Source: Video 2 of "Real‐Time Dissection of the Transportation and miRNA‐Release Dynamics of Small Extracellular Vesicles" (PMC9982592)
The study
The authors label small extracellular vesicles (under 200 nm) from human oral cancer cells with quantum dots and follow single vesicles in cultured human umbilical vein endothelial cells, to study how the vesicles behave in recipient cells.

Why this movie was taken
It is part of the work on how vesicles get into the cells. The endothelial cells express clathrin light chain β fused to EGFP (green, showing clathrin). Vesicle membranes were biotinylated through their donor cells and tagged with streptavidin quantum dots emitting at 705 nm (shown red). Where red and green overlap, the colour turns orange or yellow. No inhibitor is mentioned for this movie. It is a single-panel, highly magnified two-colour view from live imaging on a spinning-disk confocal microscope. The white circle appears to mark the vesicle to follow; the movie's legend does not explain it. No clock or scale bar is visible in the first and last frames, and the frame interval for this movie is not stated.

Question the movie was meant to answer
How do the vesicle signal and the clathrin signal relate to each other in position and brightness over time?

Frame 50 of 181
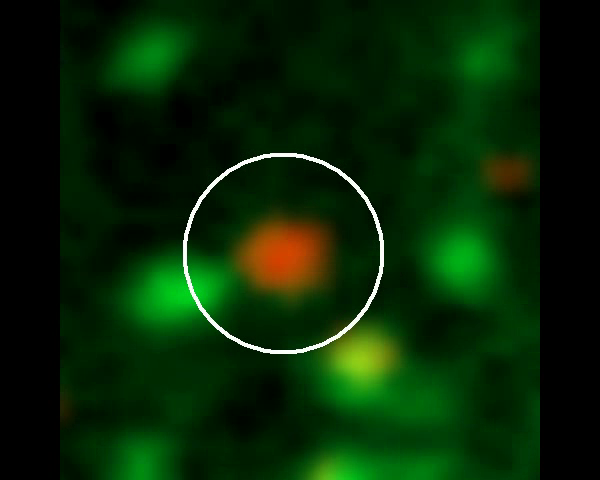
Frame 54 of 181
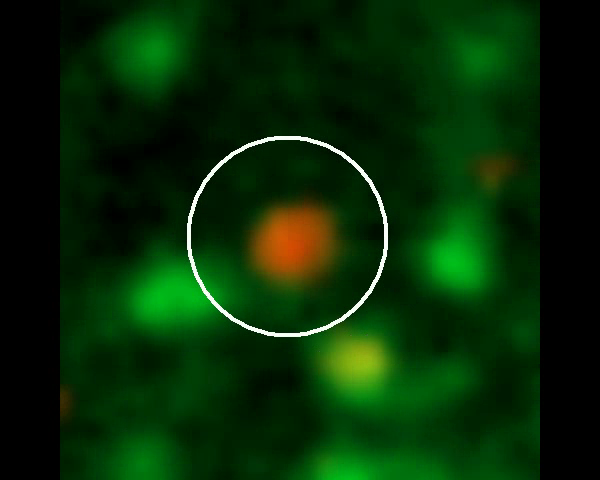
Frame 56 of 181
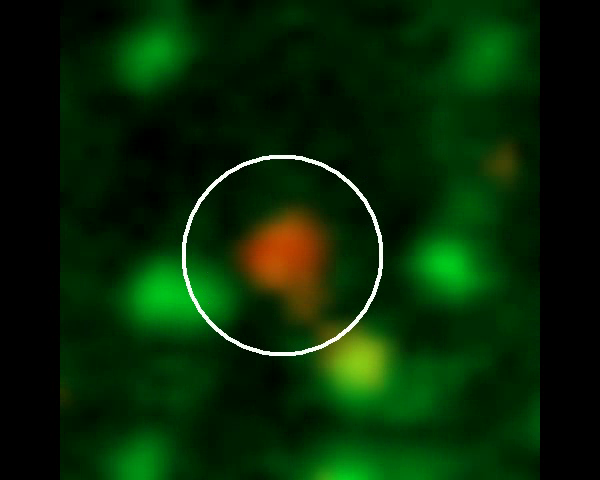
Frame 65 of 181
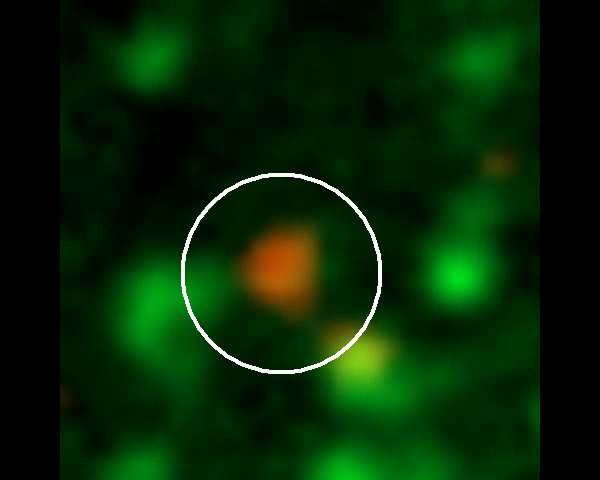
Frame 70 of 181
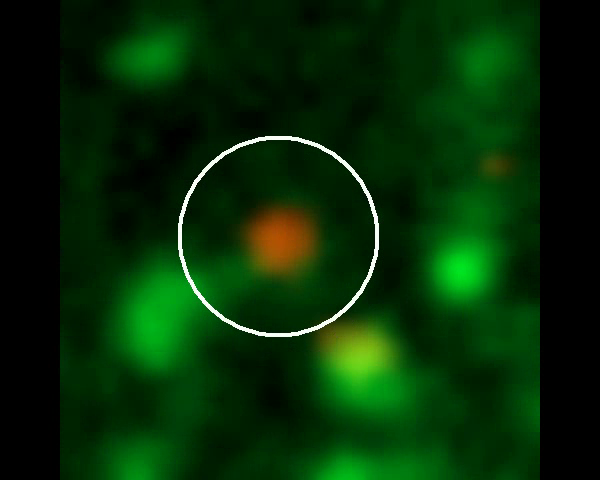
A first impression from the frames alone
The vesicle's wandering becomes almost one-dimensional well before clathrin joins it. Seen: up to about frame 37 the vesicle wanders widely in both directions. From about 42 to 95 it still shuttles back and forth along one axis, with large excursions near 65 and 73-76, but its sideways range is only about a third of that. The later shrinkage of roaming is therefore a second step; part of the restriction precedes the distinct clathrin spot. The summary links slowing to clathrin and misses this anisotropic stage. Inference: the vesicle may be held on a linear element such as an actin bundle, a membrane ridge or a microtubule, or corralled in a narrow lane between clathrin structures, and be immobilised only later. Positions were judged from sampled frames.

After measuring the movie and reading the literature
Vesicle roams less, but not along a line
In the one vesicle that could be tracked, roaming shrinks during the movie, but its motion before clathrin appears is not detectably line-like, and the movie cannot show whether the slowing came before clathrin.

Limits first: this is one vesicle in one movie. No other clathrin movie exists to repeat it, no cytoskeleton is labelled, and a test of the order of slowing and clathrin arrival came out undecided.

The claim was that the vesicle first wanders in two dimensions, then from frame 42 to 95 shuttles along one line before clathrin joins. I tracked it in every frame, with neighbouring clathrin spots as drift markers.

The impression has a source. Horizontal spread drops from 22 to 7 px, vertical only from 24 to 14. But the early path is a diagonal out-and-back run. Along its own axes it measures 31 by 8.5 px (ratio 0.27), against 14 by 7 px later (0.48 raw, 0.57 or 0.43 after drift correction). A diagonal looks wide in both image directions (inference). Linearity therefore did not increase; whether it decreased is undecided (p 0.13-0.20).

Frames 42-95 are ordinary for an isotropic walk (median 0.48; p 0.49-0.67), with no significant step direction. The axis turns from 22 to 91 degrees within the period. Against this, the most confined null without drift correction gave p = 0.026 (0.13 corrected), frames 42-54 are borderline, and in equal short windows the cross width narrows from 7.1 to 4.2 px, while the long axis falls from 19.9 to 11.1. Power is moderate: 44% for a free 3:1 line diffuser, 81-96% if confined. The ratio reads directed travel in Video 5 as 0.11-0.15.

Roaming does shrink in this track. The best change-point in step size is frame 79, but its intervals run from 49 to 103 and overlap the clathrin patch at 91-94. Steps are 7.0 px in frames 37-62, rise to 10.1 in 63-79, fall to 4.1, and rise again to 8.0 in 109-120, after clathrin has arrived. So "restriction precedes clathrin" is not shown.

The paper describes clathrin gathering on the adsorbed vesicle and shows snapshots, without a trajectory for it; its motion analysis concerns other vesicles. Surface wandering followed by a mobility drop at clathrin is known for dengue virus, and diffusion, drift and confinement are general virus surface motions.

Conclusion: reduced roaming is seen in 1 of 1 vesicle. The one-dimensional stage, and the filament or lane inferred from it, are not supported; weak or brief anisotropy remains possible.

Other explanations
1. Linear guide (actin bundle, ridge, microtubule). For: the 63-79 excursion (raw ratio 0.28, p = 0.105), the borderline 42-54 segment, raw p = 0.026 with the confined null. Against: turning axis, isotropic steps. No cytoskeleton label or inhibitor with clathrin, so untested directly. About 0.08.
2. Corral between neighbouring clathrin structures. For: spots flank the vesicle and windowed cross width narrows. Against: the left spot itself moves or reshapes by about 20 px SD and the motion is not line-like. About 0.09.
3. Stage vibration or drift. Against: common drift SD 2-3 px, uncorrelated with vesicle steps. About 0.01.
4. Changing blob shape (early tails; QD brightness fluctuates). May inflate early step size and anisotropy; cannot make a 78 px path, and core, full and peak positions give the same change-point. About 0.02.

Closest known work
Nearest: PMC2592694 (passages opened). Single dengue viruses diffuse on the surface, join clathrin on average 111 s after attachment, and mobility drops on overlap with a pit. Same: wandering, then lower mobility around the time of clathrin. Differs: virus; 92% join pre-existing pits. Left as new: nothing established; one vesicle showing the same sequence, order unresolved.
PMC2777510 (passages opened): review; diffusion, actin-linked drifts and confinement as general virus surface motions.
PMC11903687 (passages opened): single small vesicles tracked with clathrin-pit markers; reports clathrin-independent uptake. Differs: other cells; no one-dimensional stage in the passages read.
PMC2518865 (search abstract only): HPV16 confined, drifting and linear motion on actin-rich protrusions.
PMC4648588 (search abstract only): EGFR switches between free, confined and immobile states.

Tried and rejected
My first draft said slowing precedes clathrin; bootstrap intervals withdrew that. It also said cross-path width is almost unchanged and early motion is more line-like; equal windows narrow and the ratio difference is not significant. Phase correlation failed and was replaced by landmark medians. The clathrin patch side was chosen after seeing the movie, so all eight directions were checked: green rises on the east side from about frame 91, later north-east, but was also 53-68 above background on the east side in frames 1-36, when the vesicle lay elsewhere. Automatic tracking in Video 1 lost the yellow-circled vesicle; its late windows were ignored.

